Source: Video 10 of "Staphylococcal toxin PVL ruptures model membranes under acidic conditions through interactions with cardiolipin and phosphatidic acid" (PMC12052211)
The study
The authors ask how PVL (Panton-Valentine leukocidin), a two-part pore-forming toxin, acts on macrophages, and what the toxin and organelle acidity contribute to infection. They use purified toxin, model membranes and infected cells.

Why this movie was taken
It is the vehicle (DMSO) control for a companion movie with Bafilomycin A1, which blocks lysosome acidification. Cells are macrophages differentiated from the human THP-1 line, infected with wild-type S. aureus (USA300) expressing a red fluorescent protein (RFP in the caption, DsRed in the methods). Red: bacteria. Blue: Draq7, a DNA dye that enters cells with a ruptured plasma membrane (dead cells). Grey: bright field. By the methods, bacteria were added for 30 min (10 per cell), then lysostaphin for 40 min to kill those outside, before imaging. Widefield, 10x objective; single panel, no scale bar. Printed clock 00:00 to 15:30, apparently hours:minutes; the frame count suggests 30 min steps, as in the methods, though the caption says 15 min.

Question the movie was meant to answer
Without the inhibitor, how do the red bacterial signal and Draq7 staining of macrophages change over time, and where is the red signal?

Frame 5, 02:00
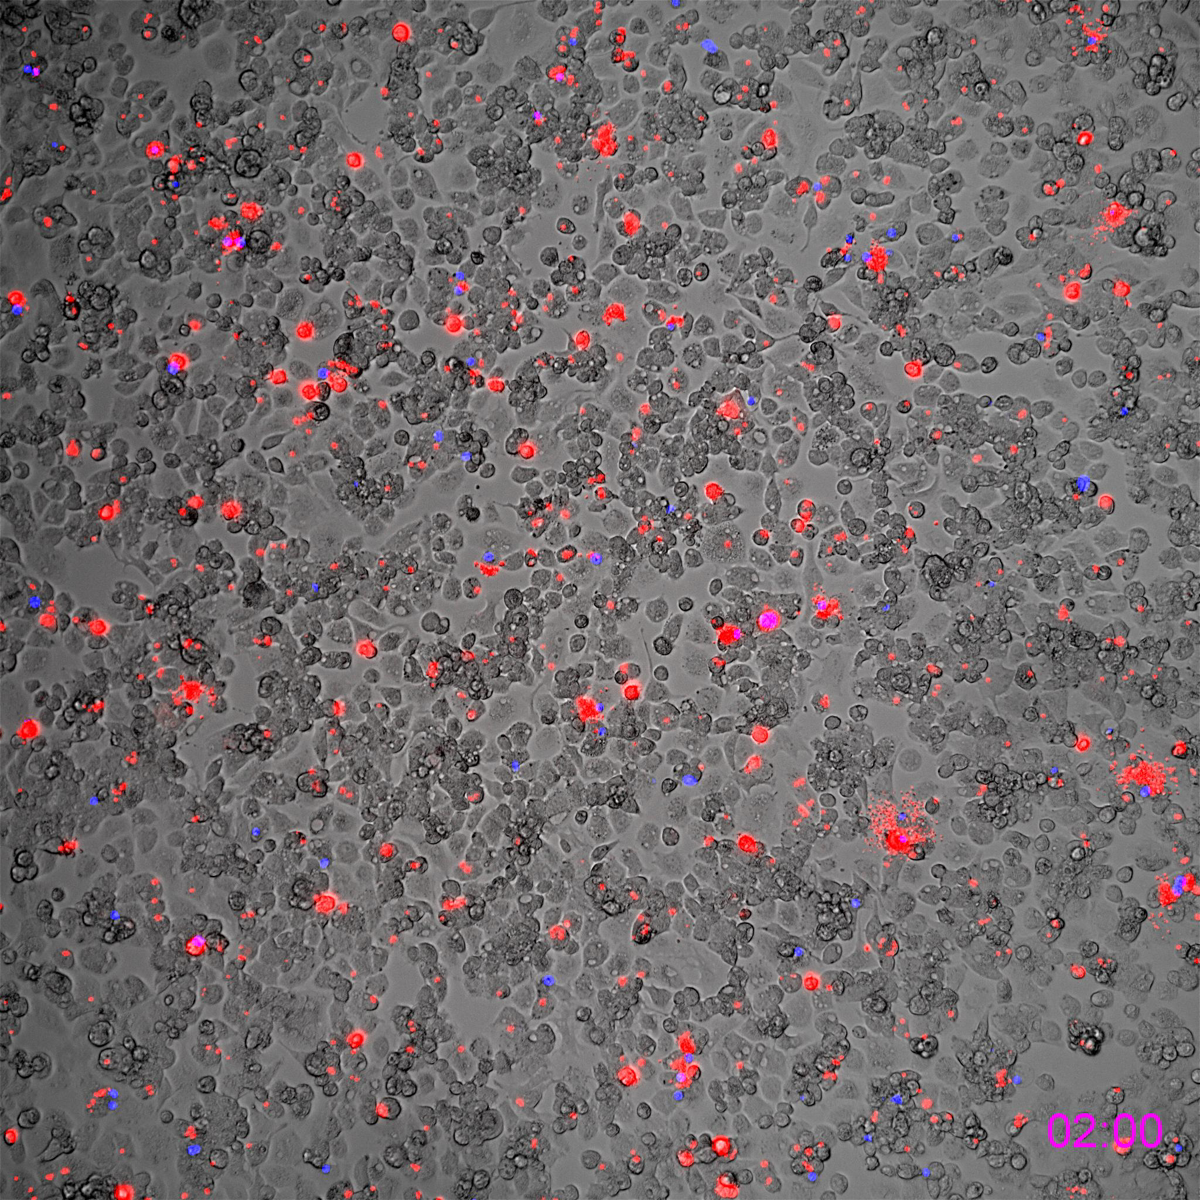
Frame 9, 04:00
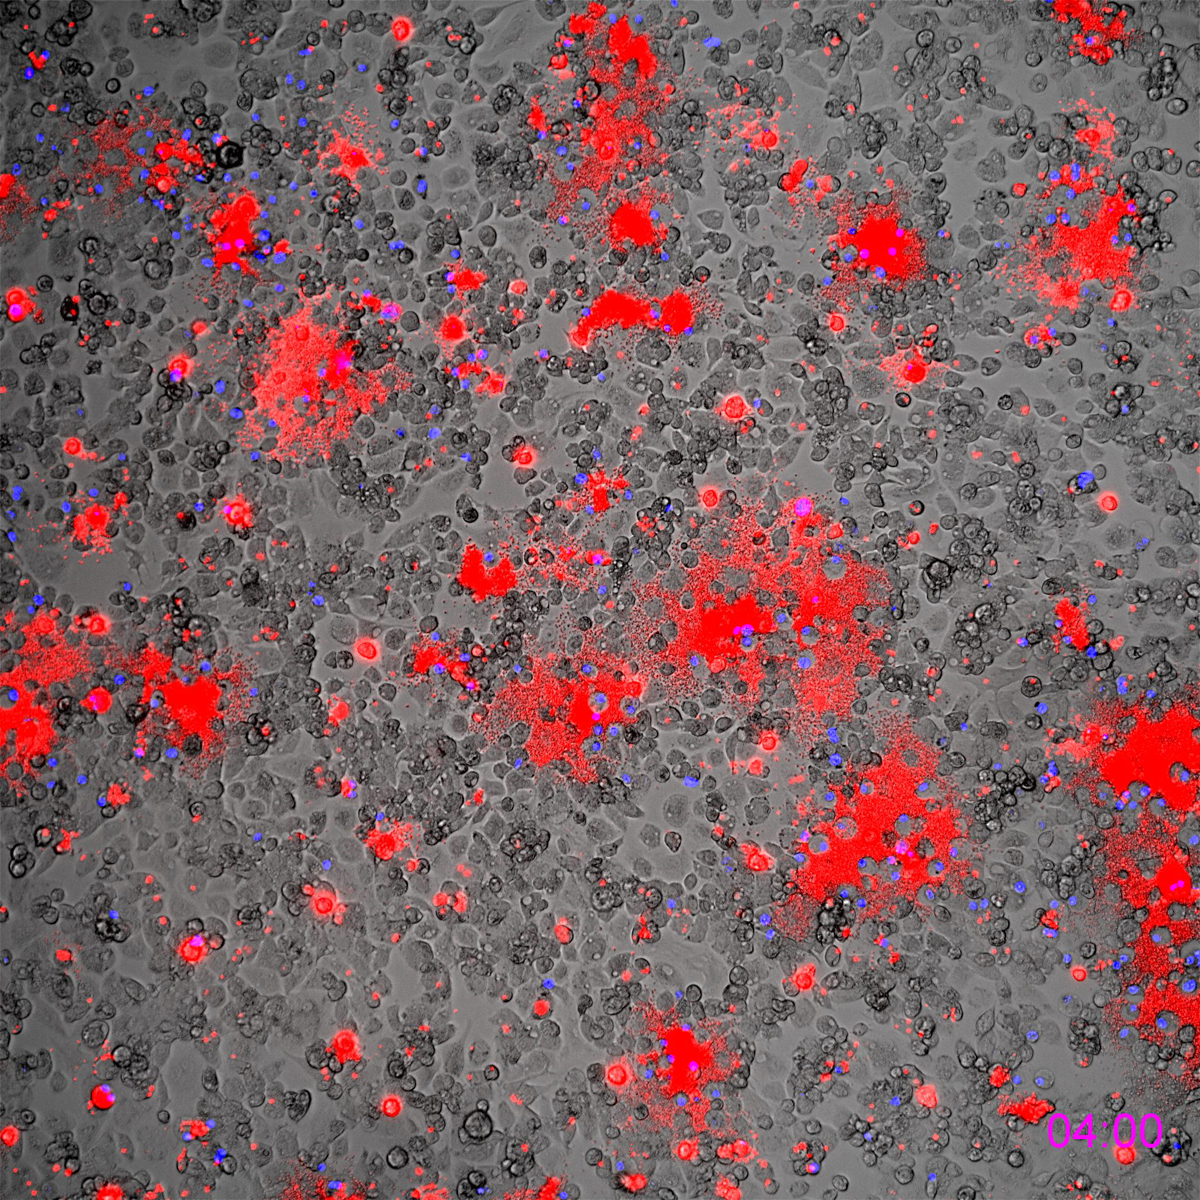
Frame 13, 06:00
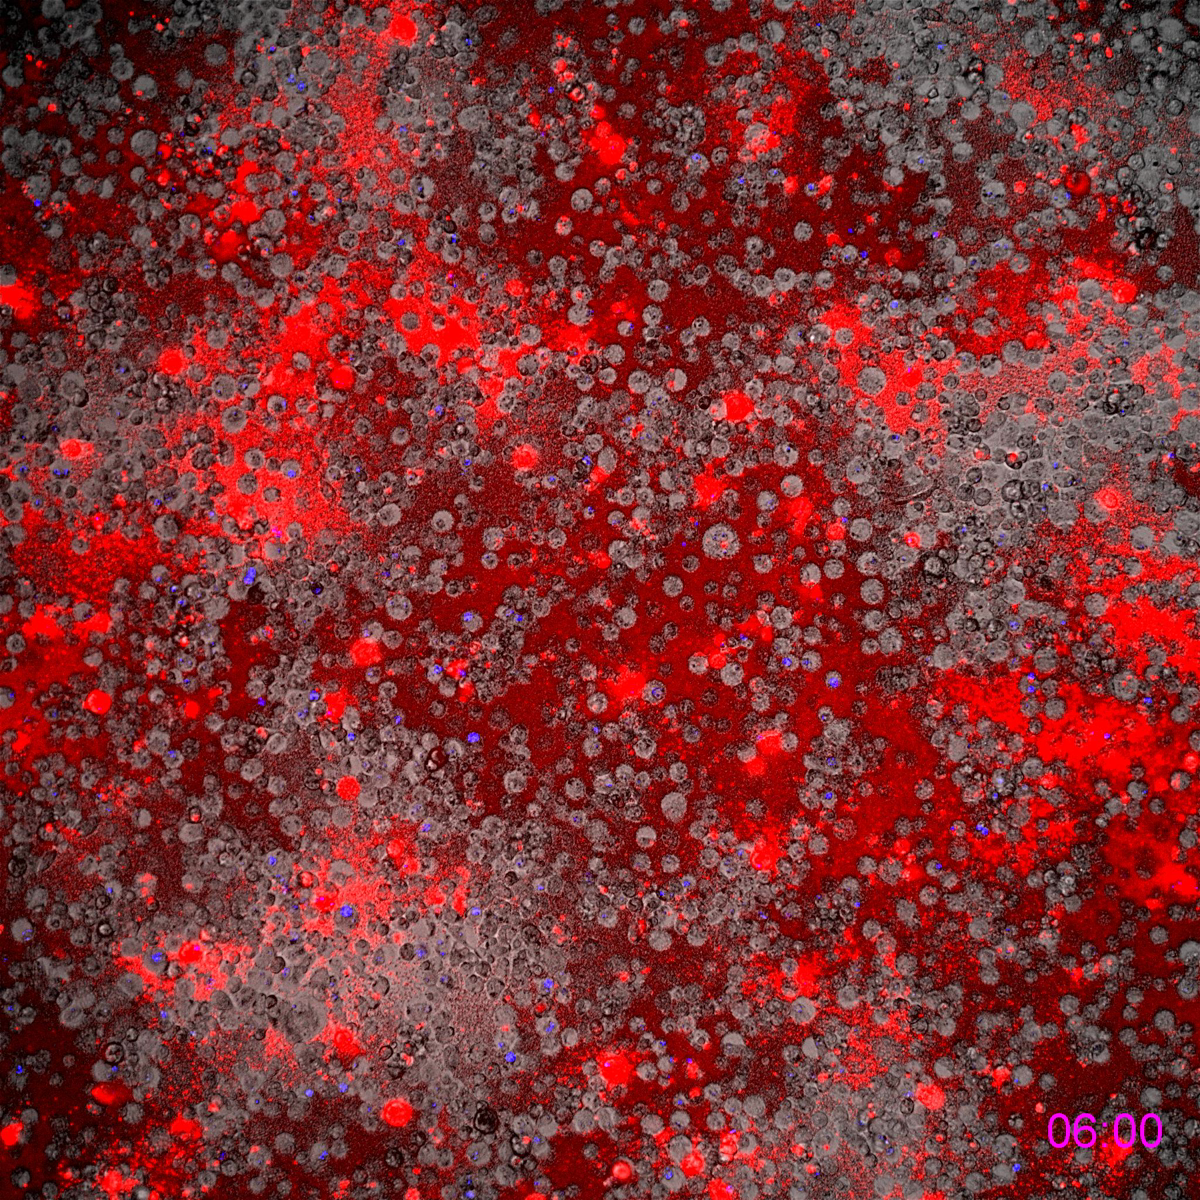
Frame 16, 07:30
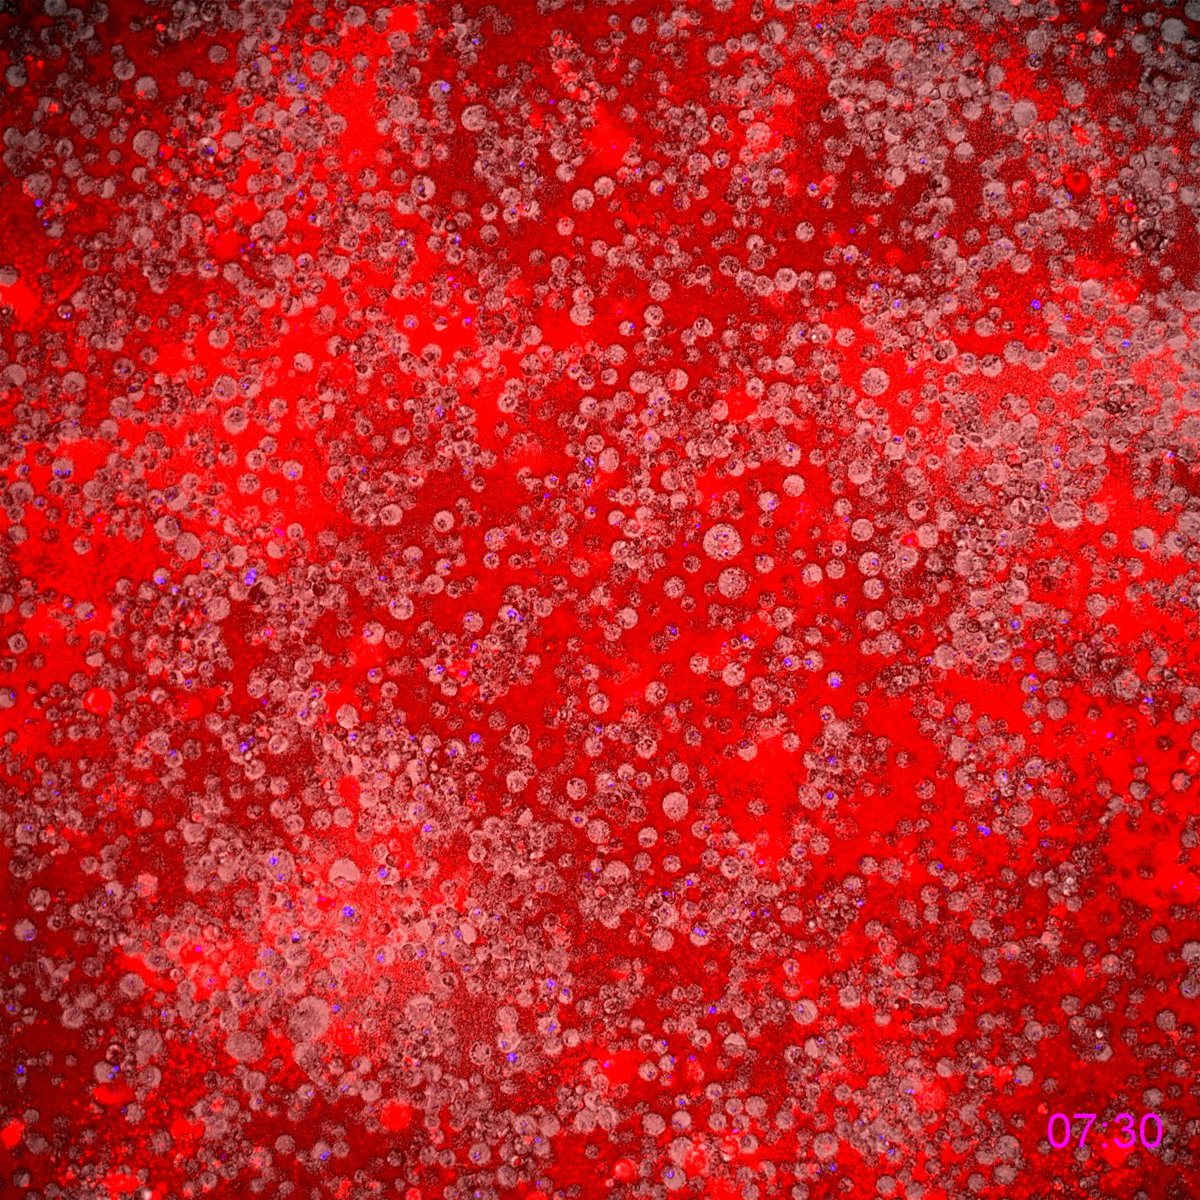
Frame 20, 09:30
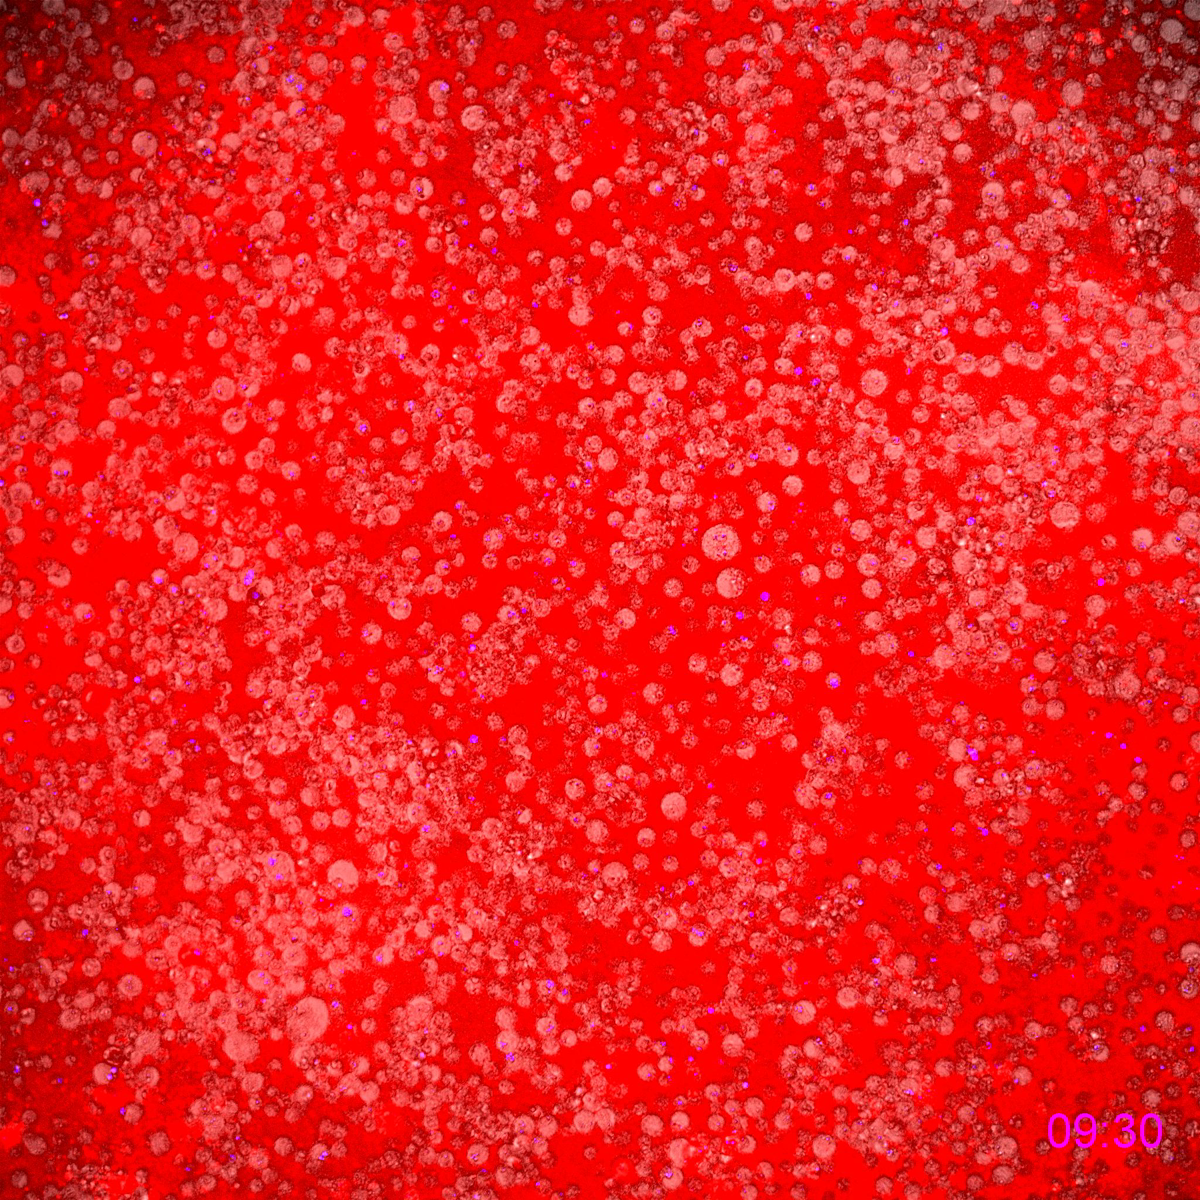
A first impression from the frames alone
Draq7-stained nuclei vanish within about an hour while the cell bodies remain. Seen: whole-nucleus staining peaks at 04:30-05:00 and collapses to sparse small specks by 06:00-07:00, while swollen discs stay in place. Earlier tracking found similar loss near and far from lawns, so cover by bacteria is not the main cause. Known: S. aureus secretes nuclease, and DNA in permeable cells is accessible. Inference: host chromatin may be digested across the culture after lysis, making Draq7 a transient marker that undercounts late death. Dye depletion, competition from bacterial or released DNA, and display rescaling are alternatives.

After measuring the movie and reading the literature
Dead macrophages lose their DNA stain during infection
In one culture overrun by Staphylococcus aureus, 378 of 407 DNA-stained nuclei of dead macrophages lost their whole-nucleus stain within 90 minutes, whenever the cells had died, so a late image misses many dead cells; digestion of the DNA by the bacteria is a likely but untested cause.

First, what is missing: nothing here tests the cause. There is no nuclease-deficient strain, fresh dye or histone marker, and the call limit allowed no further figures or movies.

What is seen: a macrophage with a burst membrane should stay marked by Draq7 while its DNA stays put. Of 407 nuclei stained at 04:30, about 29 are still stained at 06:00, while the swollen bodies remain. Nuclei first stained at 00:00 were still 53% positive at 04:30, then fell to 3%; those first stained at 04:30 fell to 4-8% within 60-90 min. The main drop follows a culture clock, although the oldest cohort had already lost half gradually. Survival does not depend on red cover.

The loss repeats in 3 of 3 infected wide-field movies opened. It is strong with Bafilomycin (S9). It is partial in S6 and S7: object counts fall by more than half, but only 91 of 594 and 45 of 488 nuclei drop below a fifth of their peak within 1.5 h, and some early cohorts fade before the wave. S7 bacteria lack PVL and the loss comes 1-1.5 h later, so neither PVL nor acidic lysosomes are required. With purified PVL and no bacteria, 13 of 14 nuclei stained at frames 3-8 persist to 4 h, though 5 earlier objects did not, and the toxin-only curve rises to 14 h.

Interpretation: patchy remnants in S6 suggest loss of DNA rather than dye, but those nuclei were chosen as solid, which inflates the change. Bright survivors and late specks suggest dye is available, but survivors were chosen for surviving and most nuclei are clipped. Loss follows mass death in every infected movie, so host enzymes are confounded with bacterial ones, and loss begins at different red areas in S6 and S7. In S5, nuclei persist beside bacteria. Staphylococcal nuclease is the leading candidate, at about 45%: SF8300, the clone named in S11 Fig, is a strong producer.

In the parts read, the paper does not report this. Fig 6 infected curves stop at 8 h with a slight dip within error; S14B and S11 stop at 5 h. Later snapshots would undercount: 720 positions were ever positive, at most 407 together. Bacterial digestion of DNA is well known; what is left as new is its possible display, and its timing, in dead macrophage nuclei. Decisive tests: a nuclease-deficient strain, fresh Draq7 at 06:00, a histone marker.

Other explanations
Host nuclease, chromatin decondensation or late necrosis (about 20%): for, every loss follows mass lysis, and S2 has far fewer dead cells; against, main-movie nuclei can stay stained for 4.5 h and toxin-only curves do not fall.
Dye depletion or capture by bacterial DNA (about 20%): for, bacteria grow at the same time, Draq7 is 600 nM, clipping hides moderate dimming, and of the 14 unclipped nuclei 64% fell below 0.2 like the rest; against, some objects stay near ceiling and new ones brighter than 150 appear to the end. That control is weak: the 49 persisting objects were chosen for persisting, and late specks may not be nuclei.
Chemical change of dye or medium by bacteria (about 10%): culture-wide, but patchy remnants and bright survivors are not predicted.
Covering by bacteria or red bleed (under 3%): no relation to local red; loss in clear areas of S6 and S7.
Rescaling, bleaching or focus (under 5%): repeats in three movies; nuclei imaged for 4 h before loss did not bleach. The frame-10 jump remains a flaw in the main movie.
Nuclei moving (under 5% for the wave): whole-field counts fall; it may explain part of the gradual early cohort loss.
Percentages are judgements and overlap.

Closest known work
PMC3214024 (opened, passages), nearest: nuclease of USA300, SF8300 included, and a nuc mutant accumulating more large extracellular DNA. Same clone and enzyme; biofilm and broth, no macrophage nuclei.
PMC8960049 (opened, passages): nuclease and AdsA turn host or trap DNA into nucleosides that kill macrophages. Same enzyme acting on DNA; no time-lapse of dead nuclei.
PMC6849659, PMC11986129 (abstracts only): nuclease against neutrophil traps. PMC7523407 (abstract only): bacteria make the LDH death assay read low. PMC6482146 (abstract only): nucleic acid dye misreads bacterial viability.
Left as new: the timing and synchrony of dead-cell stain loss in infected macrophage cultures, and the undercount. None of the searches returned it, but they match titles and abstracts only.

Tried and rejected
Lawn cover: rejected by local-red strata and clear-field loss. Pure age-dependent decay: rejected for the main movie and S9 by cohorts; only partly for S6 and S7, where early cohorts also fade gradually. Drift: under 2 px. Global dimming: not fully rejected, because of clipping, and because the 49 persisting objects were chosen for persisting. Unclipped nuclei alone: 14 of 366, too few. Blue minus green failed on S2 (cyan nuclei); redone with a cyan measure. S6 random-position rate reaches 0.28 at frame 13 and 0.11 at frame 16, so S6 cohort values contain chance overlap.

